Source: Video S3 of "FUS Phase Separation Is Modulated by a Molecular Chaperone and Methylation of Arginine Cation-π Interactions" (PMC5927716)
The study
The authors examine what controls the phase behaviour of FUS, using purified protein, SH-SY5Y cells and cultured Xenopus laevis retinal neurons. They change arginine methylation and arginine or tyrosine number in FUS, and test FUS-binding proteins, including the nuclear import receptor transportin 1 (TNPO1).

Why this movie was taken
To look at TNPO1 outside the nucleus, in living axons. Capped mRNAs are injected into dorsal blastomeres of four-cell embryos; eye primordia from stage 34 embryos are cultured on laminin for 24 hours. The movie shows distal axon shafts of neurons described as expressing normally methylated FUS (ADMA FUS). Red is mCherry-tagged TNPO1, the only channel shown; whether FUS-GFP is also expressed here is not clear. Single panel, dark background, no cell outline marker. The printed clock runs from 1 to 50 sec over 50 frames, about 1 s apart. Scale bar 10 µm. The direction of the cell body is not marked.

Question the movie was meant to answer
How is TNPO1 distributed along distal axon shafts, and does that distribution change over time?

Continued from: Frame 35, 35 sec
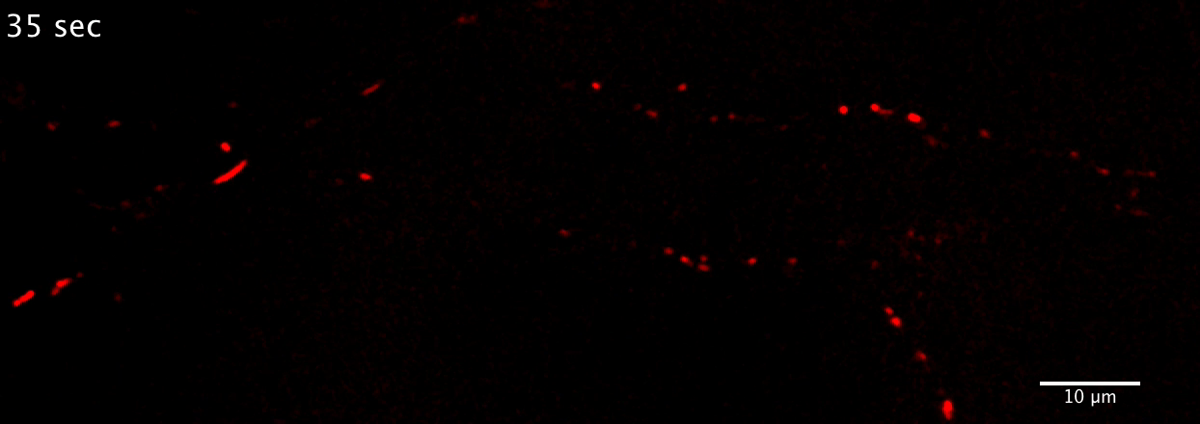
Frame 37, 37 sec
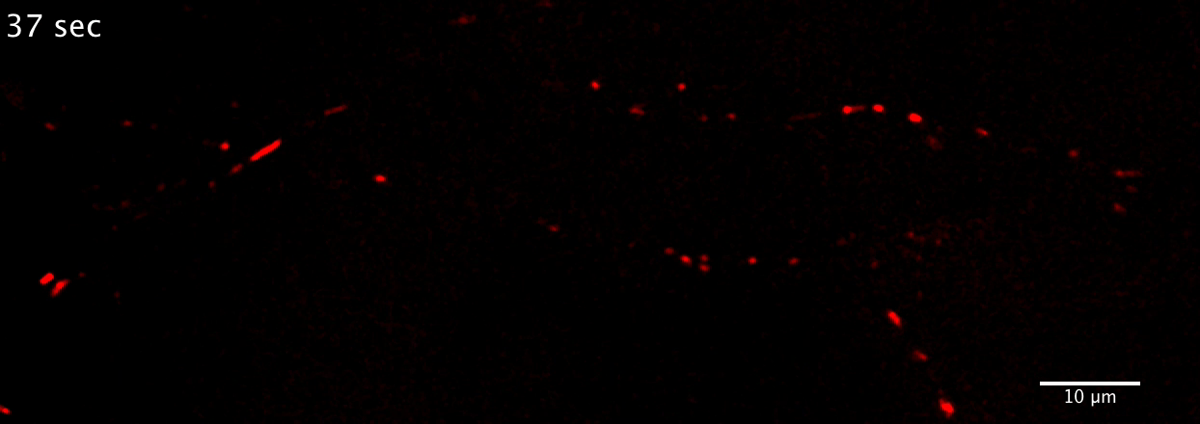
The axons slow the second TNPO1 carrier beside the stationary two-lobed cluster, while the carrier ahead runs on at full speed. The newcomer drops from about 1.8 to 1.1 µm/s and shortens from roughly 2.4 to 1.6 µm on its own offset line. Local crowding or motor disengagement fits, and motion blur may explain the shortening. The 3 µm carrier keeps its speed (2.0 to 2.1 µm/s) and length but straightens, as a flexible tubule or train would. A dim punctum now trails it. This is probably the one it had covered, so passage is likelier than fusion, though shedding cannot be excluded. An opposing streak approaches it at about 1.7, then 2.5 µm/s.

In the upper axon, the dim carrier beside the large body's neighbour apparently passes it and reaches the next parked punctum, favouring passage over fission. In the oblique shaft, the touching pair becomes one unresolved elongated body; fusion and overlap remain possible.

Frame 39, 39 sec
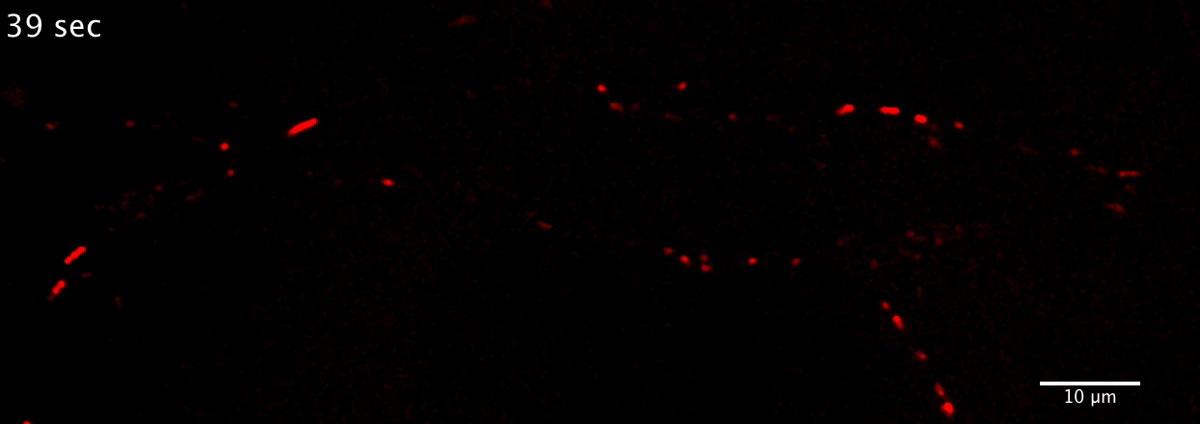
The axons put the slowed TNPO1 carrier straight back to work. It accelerates from about 1.5 to 2.2 µm/s as it clears the two-lobed cluster, lengthening from roughly 1.6 to 2.4 µm while the cluster stays put. Recovery this quick fits brief crowding or motor disengagement better than docking, and the length change again tracks speed. The 3 µm carrier ahead keeps 2.0 to 2.3 µm/s and meets the opposing streak head-on; the streak is then no longer resolved, so it may be hidden or captured. The dim punctum trailing that carrier stops.

In the oblique shaft, the merged body stretches and yields a small punctum about 2 µm away on the lower-axon side, making full fusion of the earlier pair less likely, though fission remains possible. A second small punctum emerges from the brightest body there.

In the upper axon, a parked punctum shifts about 1 µm toward the halted large body, while another carrier approaches from the far side at 1.2 µm/s.

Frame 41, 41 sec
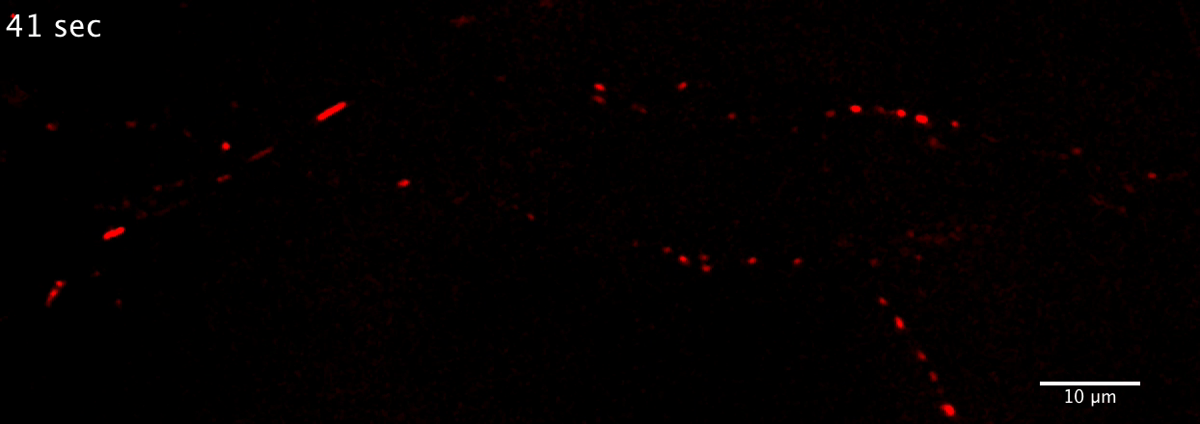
The axons let another opposing pair of TNPO1 carriers pass. A faint streak reappears behind the 3 µm carrier and runs on at over 2 µm/s, so the streak lost from view at 39 sec was most likely hidden rather than captured. The long carrier eases from over 2 to about 1.6 µm/s without shortening, so its length is largely its own, whereas most streaks shorten with speed. The second carrier follows at 2.1 to 2.3 µm/s. Behind it, the two-lobed cluster stretches as one lobe shifts about 1 µm away, probably pulled by a motor against a tether.

In the upper axon, a carrier running at about 0.8 µm/s draws level with a bright parked punctum on a slightly offset line, and both stay distinct. Farther along, a bright body edges one way at about 0.5 µm/s while a dim punctum leaves it the other way; it is probably the dim carrier that had reached that body at 37 sec, again passage rather than fission. In the oblique shaft, the small punctum from the brightest body slows from about 1.2 to 0.4 µm/s, while a lower-axon carrier speeds up from 0.5 to 1.0 µm/s. Control still looks carrier by carrier.

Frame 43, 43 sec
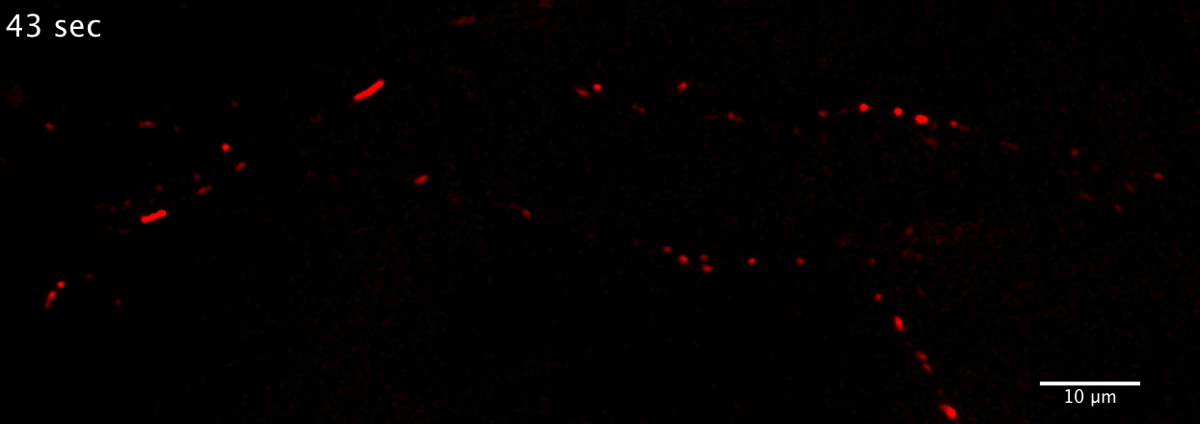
The axons now brake one fast TNPO1 carrier while two others on the same route keep running. The faint streak that had passed the 3 µm carrier moves at about 2 µm/s, then drops to roughly 0.4 µm/s and shortens from over 2 µm to a little over 1 µm, so its earlier length was largely motion blur. A dim punctum ahead of it continues the same way at 1.1 to 1.2 µm/s, which favours local motor disengagement or obstruction over a shaft-wide stop. The 3 µm carrier regains 2.0 to 2.2 µm/s and bends, and the second holds 2.1 to 2.3 µm/s. In the two-lobed cluster, the lobes creep farther apart without separating cleanly.

In the upper axon, the carrier that had drawn level with a bright parked punctum moves past it at about 0.9 µm/s while that neighbour stays, another passage on closely adjacent lines. Two puncta on the near side of the parked large body drift in opposite directions at 0.3 to 0.5 µm/s. In the oblique shaft, a small punctum closes on its neighbour at about 0.5 µm/s. No carrier visibly disperses.

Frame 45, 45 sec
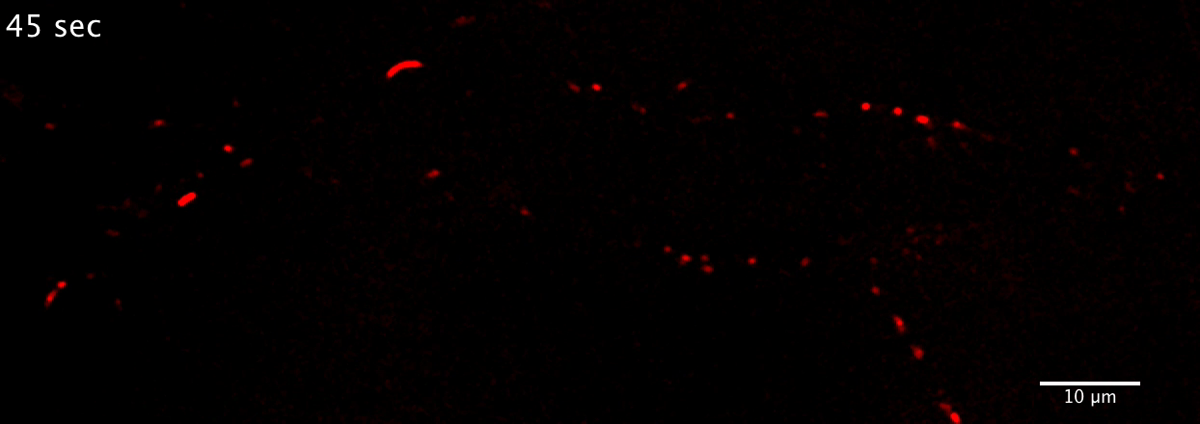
The axons steer a long TNPO1 carrier around a sharp bend and briefly reverse a stalled one. The 3 µm carrier holds 2.0 to 2.2 µm/s and curves into a clear arc exactly where the shaft turns into the upper axon, so it is flexible and follows its track through the turn, as a tubule or train of particles would.

The faint streak halted at 43 sec barely moves for a second, then backs up about 0.6 µm, so a pause can precede a change of direction, as when opposing motors take over; slippage or a tether's recoil could also explain so short a move. The dim punctum that had been ahead of it keeps going at about 1 µm/s, meets the second fast carrier and is no longer resolved, most likely hidden as in earlier passages. That carrier slows from about 2.0 to 1.6 µm/s and shortens from over 3 to about 2 µm.

In the oblique shaft, two touching puncta become one compact spot by joining or overlap, while the brightest body resolves into unequal parts about 1.6 µm apart. Most upper-axon puncta stay parked.

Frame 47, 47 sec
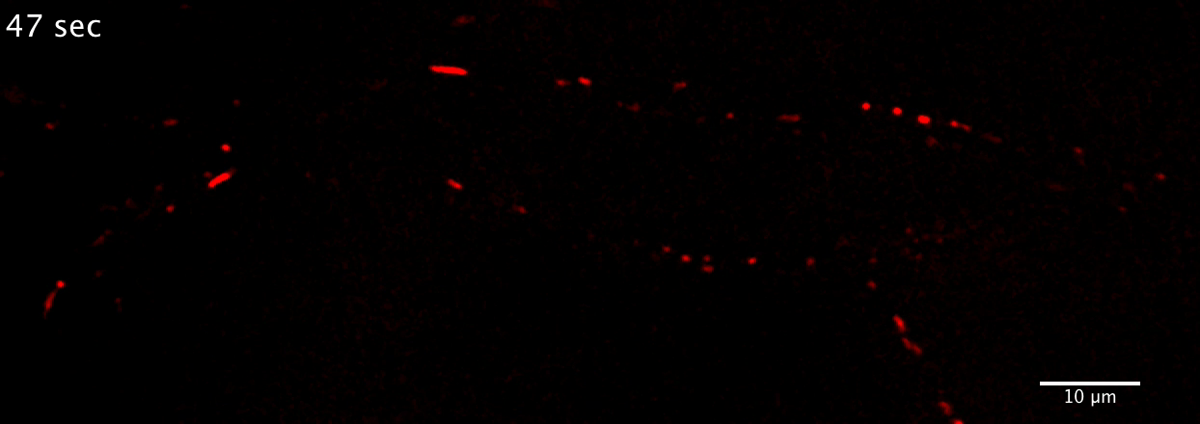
The axons carry the 3 µm TNPO1 body out of the bend and on into the upper axon, where it straightens and holds 2.2 to 2.4 µm/s. One continuous route therefore joins the shaft beyond the bend to the upper axon, as a single axon or tight bundle would. In its path a bright punctum, parked until now, sets off toward it, behind the smaller carrier that had passed that punctum.

The briefly reversed carrier returns to its original direction: the faint streak stretches, moves back at roughly 0.6 then 1.5 µm/s and overlaps the second fast carrier, leaving only a dim end visible. The sustained motor reversal I allowed at 45 sec now looks less likely than slippage, tether recoil or a momentary tug-of-war. The dim punctum hidden at 45 sec re-emerges behind that second carrier, consistent with passage without pooling, then slows. The second carrier recovers from 1.6 to over 2 µm/s and lengthens.

Farther along the upper axon, a dim punctum accelerates from about 1.3 to 1.7 µm/s and stretches, and faint streaks run up to a parked punctum beside the stationary large body. In the oblique shaft, one punctum draws out toward its neighbour; cluster loosening and overlapping particles both fit.

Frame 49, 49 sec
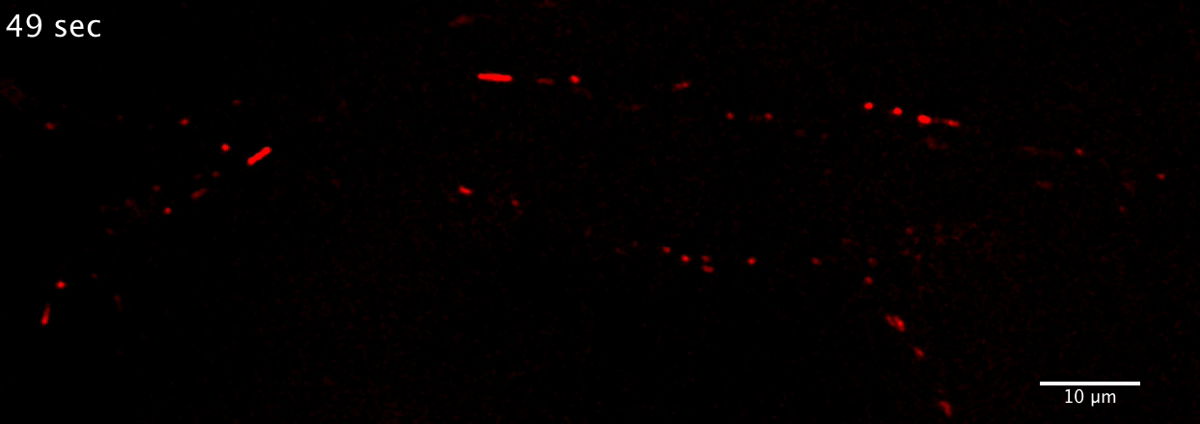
The axons let more TNPO1 carriers pass while a long-stationary body comes apart. Near the sharply turning axon, the two-lobed cluster now separates cleanly: one lobe leaves at roughly 1.0, then 0.8 µm/s, while the other stays put, about 3.5 µm away. A motor overcoming a tether fits, though the two may always have been neighbours.

The hidden faint streak re-emerges behind the second fast carrier and continues its original way at about 1.2 µm/s, another passage without evident pooling. Both long carriers hold about 2.3 µm/s at nearly constant length, although the dim and bright puncta ahead of the first now approach it head-on.

In the oblique shaft, a small body apparently crosses from one punctum to the next and begins to show on the far side, favouring overlapping particles over the cluster loosening considered at 47 sec. In the upper axon, a streak slows from about 1.5 to 0.5 µm/s and compacts some 4 µm short of a parked punctum. The brightest upper-axon bodies stay parked, so TNPO1 still redistributes mainly by individual carriers.

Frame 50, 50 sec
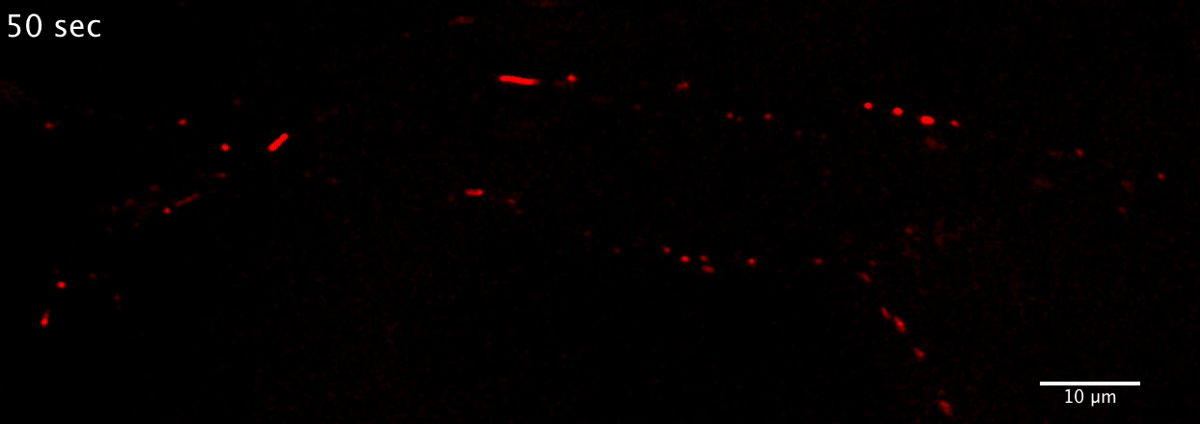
The axons finish the recording still moving and pausing TNPO1 carriers one at a time. The 3 µm carrier and its follower keep going at about 2.2 and 2.4 µm/s; the dim punctum ahead of the first shrinks to a trace beside it, probably overlapping as in earlier passages. Near the sharply turning axon, the faint streak continues the opposite way at about 1.3 µm/s and stretches, while the freed lobe slows to about 0.4 µm/s and compacts. The bright carrier on the lower route lengthens while moving about 1 µm.

In the oblique shaft, the small body now shows distinctly beyond the second punctum, about 2 µm away, strengthening the passage reading. In the upper axon, a streak beside the stationary large body separates as a compact spot.

Over 50 s, TNPO1 remained punctate and redistributed through intermittent, bidirectional transport, probably motor-driven. One channel cannot show whether these carriers contain FUS, or whether TNPO1 controls its condensation here.

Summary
These axons carry mCherry-TNPO1 as discrete puncta, probably granules, vesicle-associated protein or aggregates, in single file along their shafts (1 sec). By 4 sec some carriers run at about 1–2 µm/s while neighbours stay parked. Directed runs both ways fit microtubule motors, although no motor is labelled. Motion stays intermittent and carrier-specific: carriers pause, restart, occasionally step back by under 1 µm (4–7 and 43–45 sec) and often lengthen with speed, partly motion blur. Carriers repeatedly overlap and re-emerge (13, 15, 22, 27, 41, 47–49 sec), so passage explains most apparent mergers and splits.

The upper axon and the shaft beyond its sharp bend form one continuous route. A carrier about 3 µm long enters at 21 sec, passes a stationary cluster, covers about 40 µm between 31 and 50 sec at about 2 µm/s, and rounds the bend at 45 sec into the upper axon. A second long carrier follows from 35 sec. The other way, one upper-axon carrier rounds the bend at 30 sec and covers about 40 µm between 16 and 50 sec, pauses included. Parking is reversible: the large upper-axon body moves about 3 µm between 27 and 31 sec, then halts. The cluster stretches from 41 sec and separates by 49 sec. No carrier visibly dissolves.

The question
The movie answers clearly for bright, tagged TNPO1. It lies in puncta along distal shafts in every frame (about 6–10 per 50 µm of shaft), and its distribution changes within seconds as some puncta travel both ways while others stay put. The 4, 13, 27 and 31–50 sec frames show this best. The overall punctate pattern persists.

The movie answers only partly for TNPO1 as a whole. A dim soluble pool could be below display threshold, and overexpression may alter the pattern. Anterograde and retrograde cannot be assigned. With one channel and no comparison condition, the movie does not show whether carriers contain FUS or whether TNPO1 controls its condensation. In the authors' own presentation, another axon shows FUS-GFP granules overlapping mCherry-TNPO1, but ADMA FUS-GFP granules number well under one per 50 µm. If those counts apply here, most TNPO1 puncta are not granules of the kind counted there. Asymmetric dimethylation is reported to weaken FUS binding to TNPO1 (PMC7930572), which would not favour FUS as the main cargo either.

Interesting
1. Two long carriers keep roughly 2 µm/s, and the first stays about 3 µm long while bending. This suggests tubular endosomes or lysosomes, mitochondria, or particle trains. I am confident of the length and flexibility, not the identity. Other importins form axonal puncta that partly travel with Rab7a late endosomes (PMC11982482), and RNA granules associate with such endosomes in retinal axons (PMC6333918). Because mCherry survives in lysosomes after cleavage from its partner (PMC10085801), some signal could be degraded fusion. Endolysosomal and mitochondrial markers and TNPO1 antibody staining would test this.

2. Some "parked" bodies creep together. After its run, the large upper-axon body lies about 1.8 µm back toward its start by 50 sec, and two bright neighbours also shift that way. In the oblique shaft two bodies creep about 2.4 and 3.4 µm the same way from 1 to 24 sec, near 0.1 µm/s, while bodies in other shafts stay put. Local recoil, microtubule sliding or slow transport could explain it. Confidence is moderate, because I match bodies by brightness and order. Microtubule and membrane labels would test it.

3. Carriers pass without evident pooling, and the cluster never rounds up, whereas purified FUS droplets in the same study do so within about 5 s of contact. This suggests separate tracks or bounded cargo. I am fairly confident of passage, less so of no exchange. Two-colour or photoconvertible TNPO1 would test exchange; labelled FUS and RNA would identify cargo.

